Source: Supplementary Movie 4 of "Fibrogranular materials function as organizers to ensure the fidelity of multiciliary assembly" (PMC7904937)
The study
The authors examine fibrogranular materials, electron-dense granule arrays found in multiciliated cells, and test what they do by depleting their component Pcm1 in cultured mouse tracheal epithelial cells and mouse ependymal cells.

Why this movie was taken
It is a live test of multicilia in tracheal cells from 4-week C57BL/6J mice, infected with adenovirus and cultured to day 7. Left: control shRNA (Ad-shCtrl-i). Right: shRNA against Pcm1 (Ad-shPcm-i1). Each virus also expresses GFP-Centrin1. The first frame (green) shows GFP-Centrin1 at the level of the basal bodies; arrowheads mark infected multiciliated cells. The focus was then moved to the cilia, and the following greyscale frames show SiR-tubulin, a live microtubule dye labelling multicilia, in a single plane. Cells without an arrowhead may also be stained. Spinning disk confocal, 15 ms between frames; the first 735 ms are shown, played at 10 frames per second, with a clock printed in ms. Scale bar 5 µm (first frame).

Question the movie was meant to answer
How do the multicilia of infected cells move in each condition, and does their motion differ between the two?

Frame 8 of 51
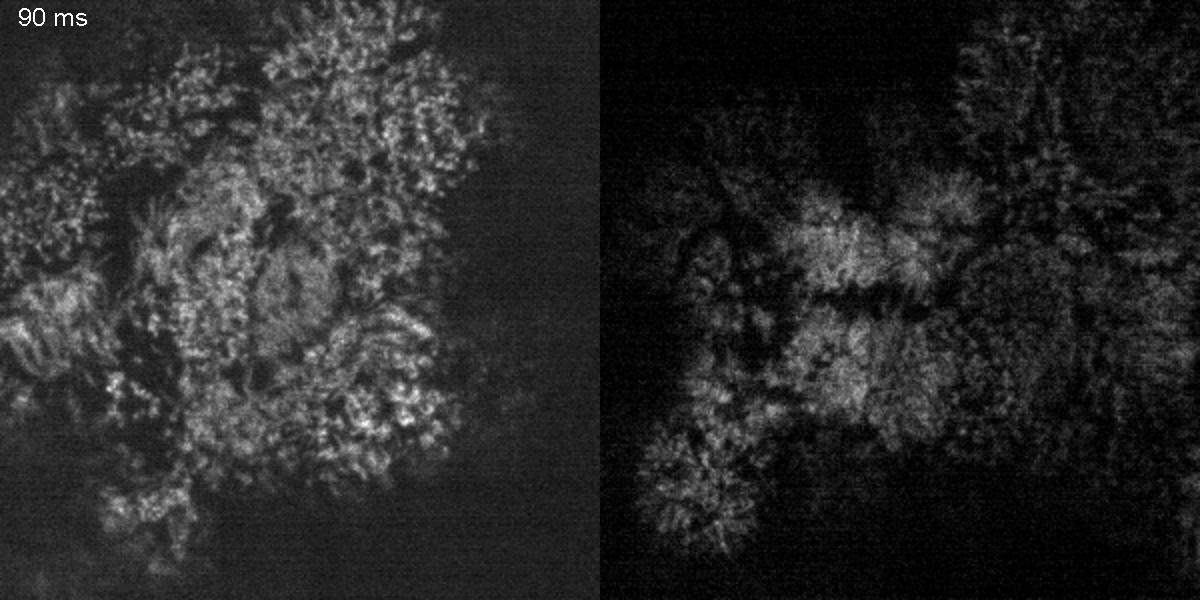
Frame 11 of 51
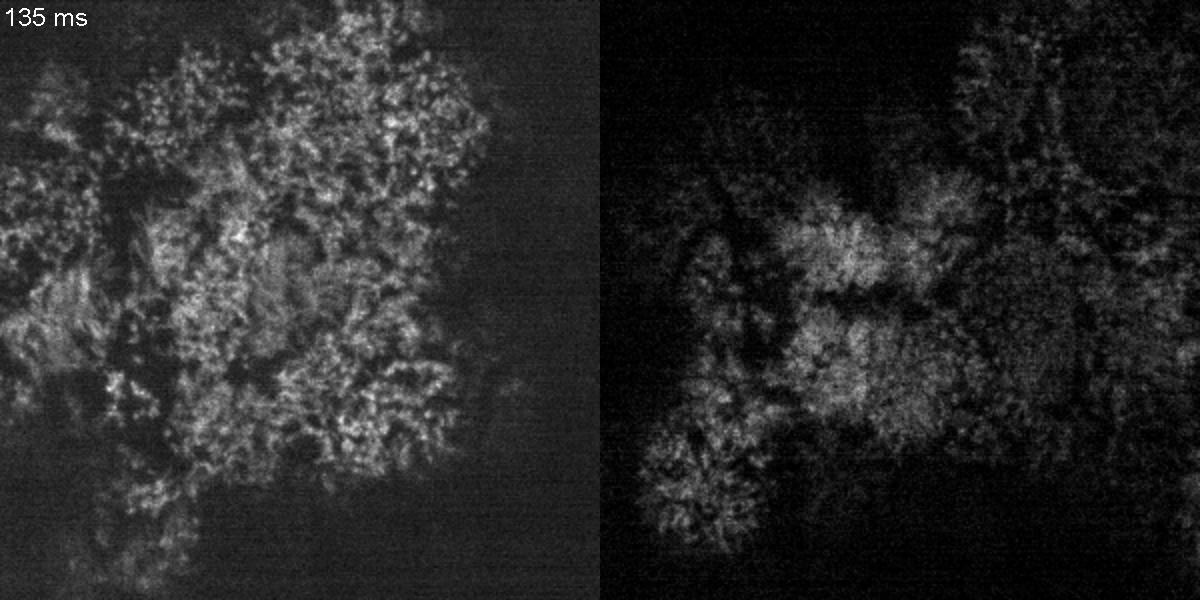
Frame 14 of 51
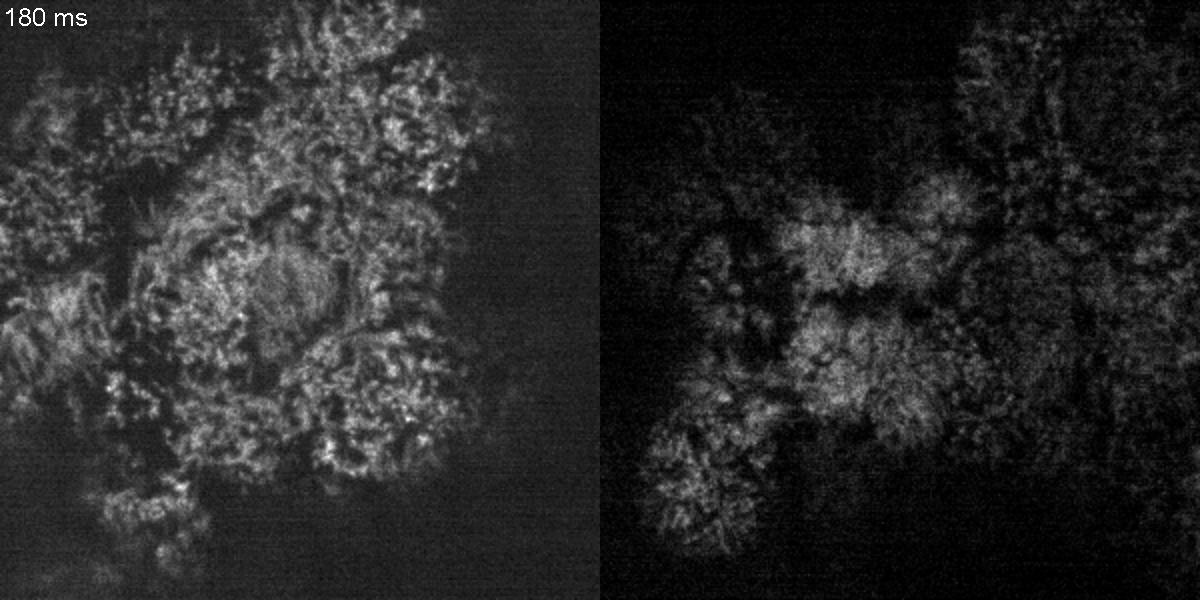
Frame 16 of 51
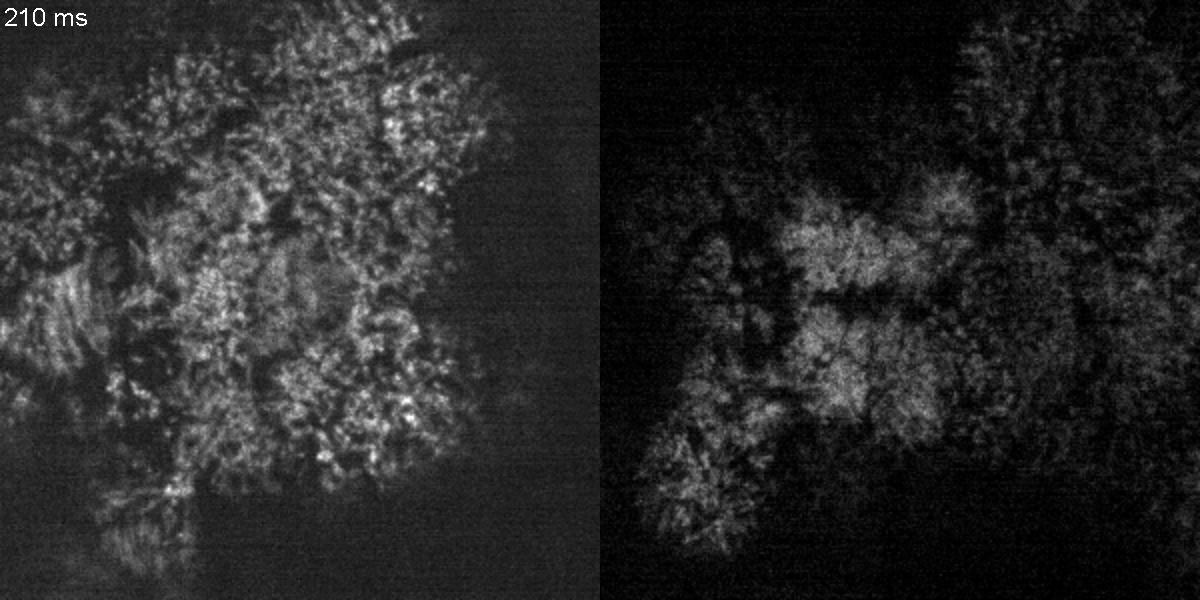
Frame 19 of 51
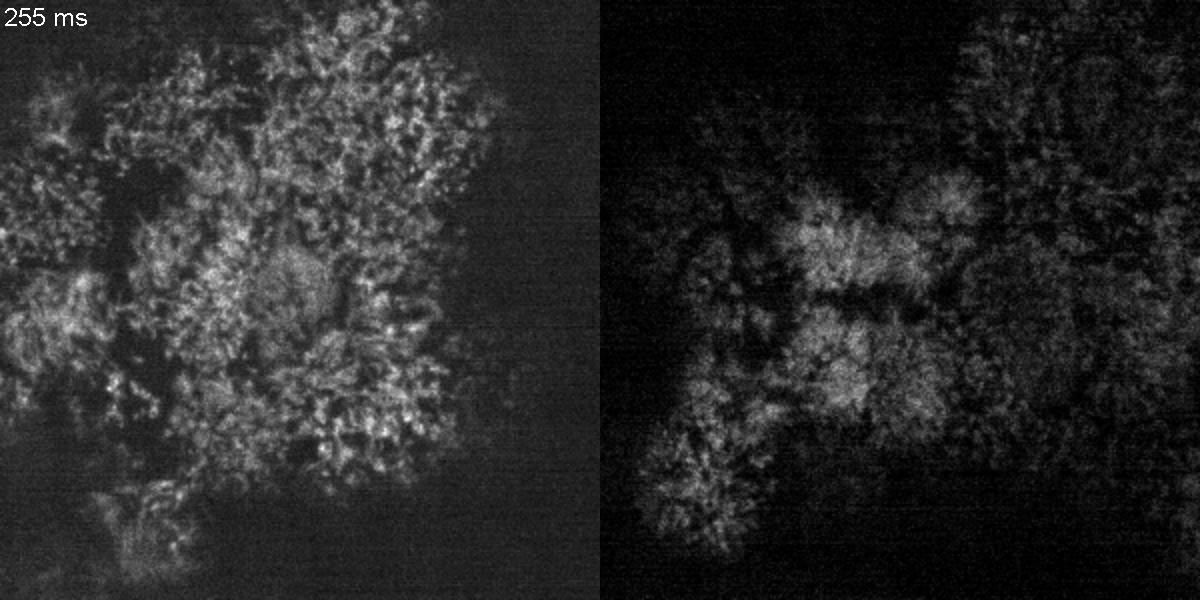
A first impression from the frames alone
The slow edge cell may beat by stroke-and-pause, not by slow bending. Seen: the bundle swings inward at about 90-135 ms, outward by 255 ms, stays out until about 405 ms, swings in at 420-465 ms, stays in until about 585 ms, and swings out by about 630 ms. Most swings take roughly 45-60 ms, while the holds at each end often exceed 100 ms. Control patches developed a sweep in 30-45 ms, so the low rate (about 3 Hz) seems to come mostly from pausing at the two ends. This revises my earlier reading of a uniformly slow stroke. Inference: the dyneins can still drive a nearly normal-speed bend, but switching between opposing doublet sets is delayed, as if the axoneme were bistable. The cell carries no arrowhead, so a Pcm1 cause is not shown.

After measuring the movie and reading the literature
Slow edge cilia swing slowly, pausing only partly
One bundle of cilia at the edge of the Pcm1-knockdown field swings at under 3 beats per second, and 13 of its 14 measured swings took 75 ms or longer, so this is a slow stroke with some lingering at the ends and not a normal-speed stroke held up by long stops.

Three tests this question needs could not be made: the swing and dwell of control cilia are too fast for 15-ms frames, only 735 ms is shown, and Pcm1 was not stained in this cell. What follows concerns one tuft and about two cycles.

At the right edge of the Pcm1-knockdown field, beyond the brighter GFP-marked basal bodies, a tuft sweeps in and out. The first reader saw 45-60 ms swings separated by holds often over 100 ms and proposed delayed dynein switching.

The slow oscillation is real. A bright ridge crosses about 40 px (4.3 um) and returns with a period of about 355 ms; pattern autocorrelation peaks at 375 ms. A spectral peak alone would not show this, since four other regions of the field have similar low-frequency peaks, at least one from drift.

The fast swings are not. In the clearest band 4 of 4 swings take 75-95 ms; over four rows 13 of 14 readings are 75 ms or longer. The rows overlap and share the same swings, so this is consistency, not replication. The exception, 36 ms, spans a suspected lost frame. The fastest control patches complete a whole beat in about 100 ms.

Some lingering is real, and counts against a uniformly slow sine. Two of four turn-rounds, both in the second cycle, outlast a sine; only one exceeds 100 ms, and it runs into the end of the movie. The trace spends 0.40 of its time slow, against 0.21 for a simulated sine and 0.59 for 50-ms ramps with holds. It falls between 80- and 120-ms ramps. Roughly half the slowing may be turn-round, if controls do not dwell.

The clock is imperfect: control differences jump three times to the two-frame level, and the edge twice, suggesting lost intervals. One falls inside the swing near 630 ms.

My reading is a slow beat overall, with flattening that may be partly geometric, as one plane was read at the image margin beside other cilia. Mechanism and Pcm1 cause are untested.

Supplementary Fig. 3f plots other, arrowed cells and crops this edge out. The nearest opened paper shows wild-type mouse tracheal cilia at low pH beating at 3 Hz with longer strokes and longer rests. Pcm1-null tracheal cultures beat at normal frequency. Movies 3 and 5 show no match, 0 of 2, but are too short to be a strong test. What is left is one more example and a correction to the first reading.

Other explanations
1) Near-normal-speed stroke with long pauses (first reader), about 0.07. For: 2 of 4 turn-rounds outlast a sine; one 36-ms reading, which spans the suspected lost interval. Against: 13 of 14 readings at 75 ms or longer; 39-60-ms ramps fit worse than a sine; only 1 of 4 turn-rounds exceeds 100 ms. 2) Plane and geometry: a fixed row in one confocal plane flattens as cilia leave it or meet neighbours. About 0.5, as a cause of the flattening and compatible with the best explanation. For: rows of one tuft differ; the inner limit is x about 1140 in both cycles; the field ends at x 1200. Against: ridge brightness does not vanish in holds. Not directly tested. 3) Passive motion driven by a neighbour outside the field, about 0.1, untested. 4) Repeated frames, drift or noise, about 0.02: consecutive frames differ and a background box has no structure. 5) Lost frames: exaggerate the outward swing near 630 ms but cannot create the oscillation.

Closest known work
Nearest opened: PMC11312401 (passages), isolated wild-type mouse tracheal cilia; at pH 7.0 they beat at 3 Hz with a 136-ms effective stroke (44 ms at pH 7.4) and a mean 234-ms interval between beats (31 ms at pH 8.0). Same: about 3 Hz, with both a longer stroke and longer rests. Differs: isolated, demembranated cilia. Left as new: only one more example, in a cell of unknown state. PMC9998092 (passages): Pcm1-null ependymal cilia beat slowly; Pcm1-null tracheal cultures have normal beat frequency but fewer dyneins and assembly factors at day 7; this speaks against a simple Pcm1 cause here. PMC7147805 (passages): Rsph4a-null tracheal cilia rotate. PMC7648611 (passages): Spag17 mutant ependymal cilia have shorter intervals between strokes. PMC6249098 (abstract opening only): dynein switching hypothesis. Memory lead not opened: Hydin-mutant mouse cilia said to stall; searches did not surface that paper.

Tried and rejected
Optical flow could not rank speeds: still cells and noise gave as much motion as the edge; control cell D even matched the edge (2.56 v 2.59 px/frame). Spectral peaks near 2.0-2.3 Hz also occur in four other right-field regions, so that peak alone is not specific to the edge: the record is only 735 ms and slow drift gives the same peak; one of them (x700-780, y75-170) shows drift rather than oscillation in a check, the other three were not followed. The edge claim rests on kymographs and tracking instead. A wider tracker jumped between ridges in some rows. Repeated frames and gross drift were rejected. Control swing tracking failed at 15 ms.

